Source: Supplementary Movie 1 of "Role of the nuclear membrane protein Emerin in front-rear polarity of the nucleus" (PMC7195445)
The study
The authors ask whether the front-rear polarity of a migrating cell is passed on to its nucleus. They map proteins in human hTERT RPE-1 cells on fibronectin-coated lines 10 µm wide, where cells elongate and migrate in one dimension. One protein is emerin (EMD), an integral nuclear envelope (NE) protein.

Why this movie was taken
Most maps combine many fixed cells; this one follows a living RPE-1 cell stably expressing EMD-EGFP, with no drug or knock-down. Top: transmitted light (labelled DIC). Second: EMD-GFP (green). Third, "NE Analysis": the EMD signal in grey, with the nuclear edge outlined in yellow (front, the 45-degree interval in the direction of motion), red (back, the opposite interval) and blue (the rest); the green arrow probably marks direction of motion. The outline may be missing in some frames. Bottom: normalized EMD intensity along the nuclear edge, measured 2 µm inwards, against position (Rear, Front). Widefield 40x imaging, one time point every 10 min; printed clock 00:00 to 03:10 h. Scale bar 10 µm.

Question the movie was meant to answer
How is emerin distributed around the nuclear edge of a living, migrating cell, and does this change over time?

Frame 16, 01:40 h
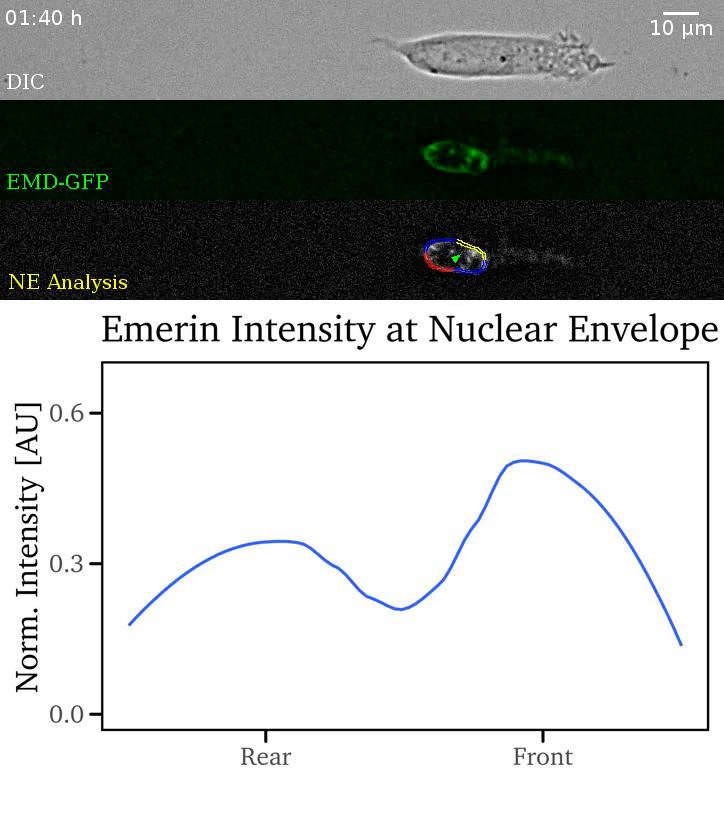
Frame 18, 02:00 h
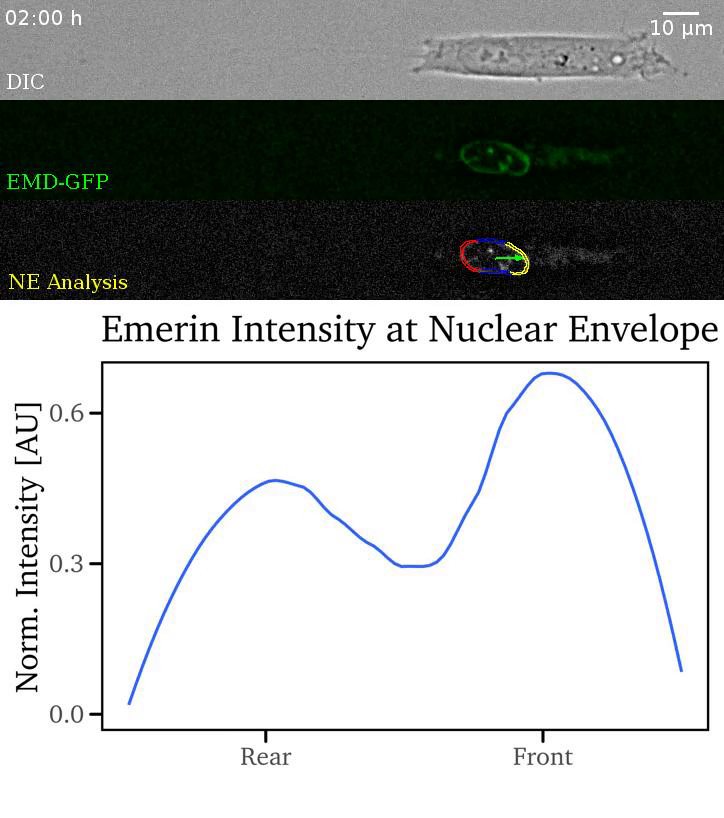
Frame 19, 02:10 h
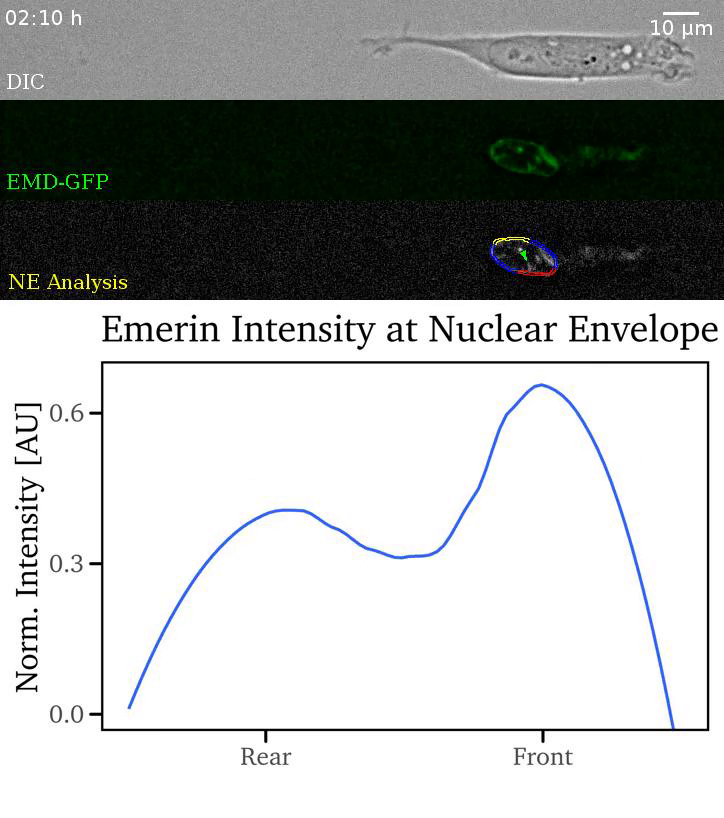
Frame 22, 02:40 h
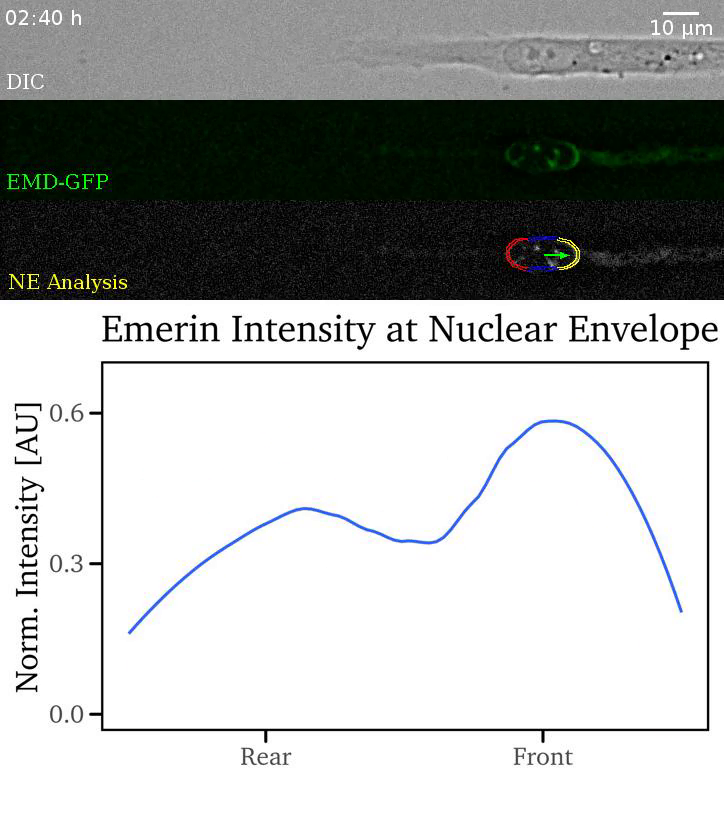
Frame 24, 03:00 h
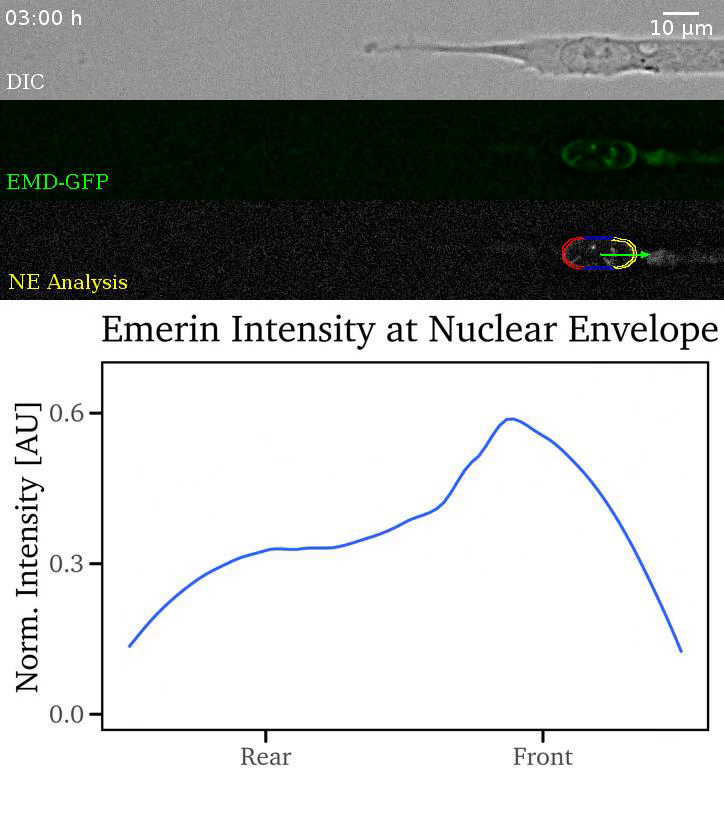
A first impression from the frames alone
Front bias is rebuilt and held while the nucleus hardly moves and the cell spreads both ways. Seen: between 02:10 and 02:40 the nucleus is stationary or advances only 1.5-3.5 µm per step and the rear extends backward as a broad sheet, yet the front rim goes from near equality to about twice the rear. The 01:50 pause shows a weaker version of the same recovery. Inference: the nuclear axis may keep a memory of direction, or follow a slower cue such as ER layout or lamina composition, rather than instantaneous motion or protrusion. Straightening and unfolding of the leading end at the same time is an alternative.

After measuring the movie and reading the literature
Nuclear front bias returns as rear rim dims
In one crawling cell the front-heavy pattern of the envelope protein emerin returned while the nucleus paused, but mainly because the rear edge dimmed as a tilted nucleus straightened, and similar swings occurred during steady crawling, so this one event does not show a memory of direction.

What is missing comes first: one cell, one usable movie, no z-stack, no second envelope marker and no reversal. The cause of the change is therefore untested.

Emerin in this cell is usually brighter at the nuclear front (ratio above 1 in 18 of 19 frames, median 2.0). The reported event is in the pixels. From frame 19 to 22 the nucleus moves -0.3, 1.7 and 3.7 µm while the ratio goes 1.10, 2.42, 2.08, 3.07; two other measures agree. The change is about three standard errors of the image. But the recovery occurs in only 1 of 2 pauses: at 01:50 the ratio barely moves in the slow step. Nor is it exceptional for this cell: an equal fall and recovery happens in steady movement at frames 8-11, and shuffled frames produce as large a rise somewhere in 27% of trials. Slow and other frames do not differ (p = 0.51).

'Rebuilt' also misleads. The front peak stays level (64, 67, 65, 64) while the rear dims (57 to 31) and total nuclear light falls 39%; only as a share of total does the front rise. At frame 19 the nucleus is tilted and folded at its leading end, then straightens. Tilted frames have lower ratios (p = 0.049, consecutive frames). I infer a shape and height effect in widefield, at about 50%. Against it, only 2 of 4 low episodes involve tilt, the frame-9 recovery is by front brightening, and tilt has no effect once GFP sharpness is controlled. Sharpness itself rises through the pause, so focus cannot be excluded.

Memory is not tested, because the cell never loses polarity: its front advances and cytoplasmic emerin stays ahead of the nucleus. The paper's frontal ER could maintain a standing bias, though its model of 50 h lifetime and negligible envelope diffusion cannot give a two-fold change in 10 min.

A separate defect matters more to users of the movie: the printed graph fits pictures four frames (40 min) earlier, mean r 0.88 against at most 0.76 for 25 alternatives, and the mis-aimed axis in picture 19 explains the odd graph at frame 23.

Fig. 4a shows this cell and the bias, not the pause; Supplementary Fig. 6 has no live emerin panel. Fluctuations are acknowledged in review. What remains new is small. A useful test is many pauses and reversals, with z-stacks and a control membrane marker.

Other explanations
1. Focus or ordinary fluctuation, about 27%. For: GFP sharpness rises through the pause (0.42, 0.46, 0.49, 0.55) and correlates with ratio (rho 0.53, p = 0.02; controlling tilt r 0.41, p = 0.08); shuffled frames give such a rise somewhere in 27%; lag-1 autocorrelation only 0.07. Against: transmitted-light sharpness falls rather than rises in the pause and does not correlate with ratio (p = 0.22); z about 3; the fold is visible. Sharpness also depends on nuclear shape, so focus and geometry cannot be separated.
2. Slow cue (ER layout or lamina) restores or holds the bias while speed changes, about 20%. For: cytoplasmic emerin stays frontal; the paper's drug data show ER and emerin bias persisting. Against: the paper's model uses a 50 h lifetime and negligible envelope diffusion, so cannot give a two-fold change in 10 min; the front peak does not gain. It can explain why a standing bias exists.
3. Nuclear memory independent of cell polarity, about 3%: the cell never loses or reverses polarity, so untested.
4. Motion lowers the ratio: ratio after larger steps is lower (rho -0.55, p = 0.018; p = 0.05 without frame 16; changes -0.51, p = 0.03). Weak, one cell, uncorrected for multiple tests; the simple slow-versus-other comparison is negative (p = 0.51).
5. Printed-graph artefact: cannot explain the pixel result, but same-frame graph readings are invalid.

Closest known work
Nearest: PMC7195445 (source, opened): same cell, live frontal emerin bias with fluctuations acknowledged in review; bias persists, though reduced by cytochalasin D and nocodazole, with ER and Golgi still frontal. Left as new: only that in 1 of 2 pauses of one cell the bias was present and rose while the nucleus was nearly still, through rear dimming.
PMC6952994 (opened, passages): strain on micropatterns moves emerin from inner to outer envelope and ER; no front-rear or live timing in the passages read.
PMC6373915 (opened, passages): nuclear orientation and Golgi-nucleus position as polarity markers in motile fibroblasts, persistence about 4 h; no envelope protein seen.
PMC11955551 (opened, passages): TRF2-emerin complex and 1D migration; no emerin bias dynamics seen.
PMC12910434 (abstract opening only, not opened): tall wrinkled versus flat smooth nuclei; a general lead for the geometry reading.

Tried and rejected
First segmentation failed and was replaced. Frame 25 mask bad, excluded. Transmitted-light tail width and rear length look unreliable and correlated with nothing. Bleaching: bright internal puncta do fall about 15% in the pause (100, 97, 89, 85) and are 94 at frame 23, while the front peak is flat; this cannot cause a front/rear difference. Repeated frames: none among 6-25; frames 1-5 are black. Slow versus other frames: not significant. Tilt independent of sharpness: no effect. Same-frame reading of the graph: rejected.

